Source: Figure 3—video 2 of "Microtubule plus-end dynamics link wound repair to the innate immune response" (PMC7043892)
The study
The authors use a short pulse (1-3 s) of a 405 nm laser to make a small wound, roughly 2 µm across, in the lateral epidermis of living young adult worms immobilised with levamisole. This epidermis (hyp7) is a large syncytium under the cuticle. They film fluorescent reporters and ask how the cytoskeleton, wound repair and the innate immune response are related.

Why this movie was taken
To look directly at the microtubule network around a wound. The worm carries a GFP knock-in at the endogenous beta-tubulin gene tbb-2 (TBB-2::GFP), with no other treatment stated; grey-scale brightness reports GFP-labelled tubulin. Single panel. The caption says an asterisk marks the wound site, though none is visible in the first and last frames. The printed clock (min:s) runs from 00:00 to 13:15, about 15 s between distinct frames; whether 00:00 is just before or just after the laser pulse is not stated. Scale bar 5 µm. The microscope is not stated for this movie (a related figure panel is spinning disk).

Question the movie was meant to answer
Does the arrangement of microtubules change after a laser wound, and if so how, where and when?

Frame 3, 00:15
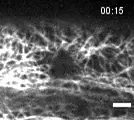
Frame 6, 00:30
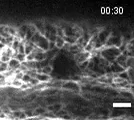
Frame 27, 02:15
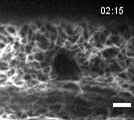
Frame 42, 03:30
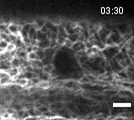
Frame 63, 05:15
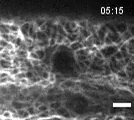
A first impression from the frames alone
The cleared area has two zones: a core that excludes tubulin and a haze-filled shoulder with few microtubules. Seen: beside the dark core, a grey wedge about 2 µm across keeps diffuse TBB-2::GFP signal but has few resolved strands from about 00:15 to 06:15, with a faint thin strand along its inner edge at the core. Resolved strands become common there only later. Inference: two processes may be separable here. Cytoplasm or volume would be lost or replaced in the core, and polymer alone would be lost or suppressed in the shoulder, for example by calcium or local loss of growth sites. If so, the tubulin gap measures exclusion and underestimates the zone of microtubule loss. Out-of-focus light could supply some of the haze.

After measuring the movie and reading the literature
Grey, strand-poor rim beside a worm wound gap
Beside the black gap left by a laser wound in worm skin there is a grey patch with few visible microtubules, but its grey level is what neighbouring blurred light would give and similar patches occur elsewhere, so the movie does not show two separate kinds of damage.

The decisive test could not be run: there is no soluble marker and no z-stack, so whether the grey rim holds free tubulin is untested, as is any cause.

When a 405 nm pulse wounds the worm's epidermal syncytium, the microtubule mesh around the hit goes dark. The reader proposed a core without tubulin and a grey shoulder that keeps soluble tubulin but has lost its microtubules.

Both appearances are there in this one wound. By 00:15 a black core is present, darker than any comparable patch of hyp7 from 00:30. To its upper left lies a grey wedge about 3 µm across, edged by a thin strand. Its strand score is in the lowest 3-6% of same-shaped patches until about 05:15, then climbs if drift is corrected; a fixed mask puts it low again at the end. The right side is even poorer in strands.

The inference is much weaker. The wedge is no greyer than other mesh holes: its valley brightness is the 30th-38th percentile, and blurred neighbouring light predicts it, though that model is imprecise and fits the core as well. The right shoulder is about one SD brighter than predicted. Patches this strand-poor occur away from the wound, and this spot was already on the poor side beforehand, in a partly saturated frame.

Other wounds split. In the confocal TBB-2::GFP wound strands vanish over a ring reaching roughly 3 µm while only the inner 1.1-1.4 µm is completely black. That supports a wider zone of microtubule loss. But the haze is a few grey levels above a clipped black, and usually falls away from strands. In two of two MAPH-1::GFP wounds strand signal and valley brightness fall together, with no shoulder. So a strand-poor zone wider than the core is seen in 2 of 4 measured wounds.

Bleaching alone is unlikely for this large gap, several times wider than the roughly 2 µm spot and ending at a straight border, probably the seam cell. It could explain the small confocal core. Calcium was filmed by the authors in another strain.

Figure 3C shows the microtubule-poor area and regrowing tips; Figure 3D shows a single dark disc. The text read does not describe two zones. Nested laser-damage zones are known in Drosophila, and calcium-linked microtubule depletion zones in plant cells.

My judgement: a real but unremarkable strand-poor rim, best read as a graded wound edge seen through ordinary haze.

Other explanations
1. Two real zones, soluble tubulin kept in the shoulder and polymer lost (about 18%). For: confocal wound; right shoulder. Against: 0 of 2 MAPH-1 wounds, though MAPH-1 marks mainly polymer; the blur model does not require it. Calcium as cause is untested: a rise is reported at these wounds, in another strain.
2. A pre-existing mesh hole or organelle beside the wound (about 10%). For: strand score was already at the 17th percentile. Against: strand score roughly halved at 00:15 and mean brightness fell from the 45th to the 4th percentile.
3. Bleached but intact microtubules with fresh soluble tubulin diffusing in (about 7%). For: 405 nm at maximum power in FRAP mode. Against: the gap (about 7 µm across) far exceeds the roughly 2 µm spot and stops at a straight lower border, probably the seam cell (inference), which scattered light should cross. Not excluded for the confocal core, near spot size.
Display scaling: the pre-wound frame is brighter and background drifts, so within-frame ranks were used.

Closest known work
Nearest: PMC7043892 (source, opened): same wounds; Figure 3C shows the microtubule-poor area and regrowth, names no two zones. Left as new: only that the strand-poor area may be wider than the fully dark core, in 2 of 4 measured wounds.
PMC8476025 (opened, passages): nested damage zones around pulsed-laser wounds in Drosophila tissue, central fluorescence loss argued to be more than bleaching. Same idea of nested zones; differs in tissue, scale of many cells, laser, and no microtubule readout in the passages read.
PMC4566988 (opened, passages): calcium-dependent circular depletion zones in the cortical microtubule array of plant transfer cells, attributed to local depolymerisation. Same proposed cause; no wound.
PMC8509258 (opened, passages): single-cell wound review; microtubules gather radially at wounds, no core/shoulder distinction in passages read. The Mandato and Bement 2003 and Abreu-Blanco 2011 papers it cites were not opened.
PMC5053806 and PMC7855202 (opened, passages): microtubule stability and C. elegans wound repair; no such zone in passages read.

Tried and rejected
Same-shape sliding patches as an internal control: wedge unusual but inside the field's range; patches overlap, so they are not independent. Blur model: no extra soluble tubulin needed, but the error is large, the left wedge has 2 minima, and the core is fitted as well, so it is weak in both directions. Drift correction: about 2.5 px; late return seen with it, not with the fixed mask at the end. MAPH-1 radial profiles: no shoulder in 2 of 2. Confocal hole brightness against distance to strand: too close to black level, and changes from frame to frame. EB1/actin and PIP2: by eye only, asterisks cover the wound. Confocal core green rises later with the red actin channel, so bleed-through cannot be excluded and core refilling is not claimed.

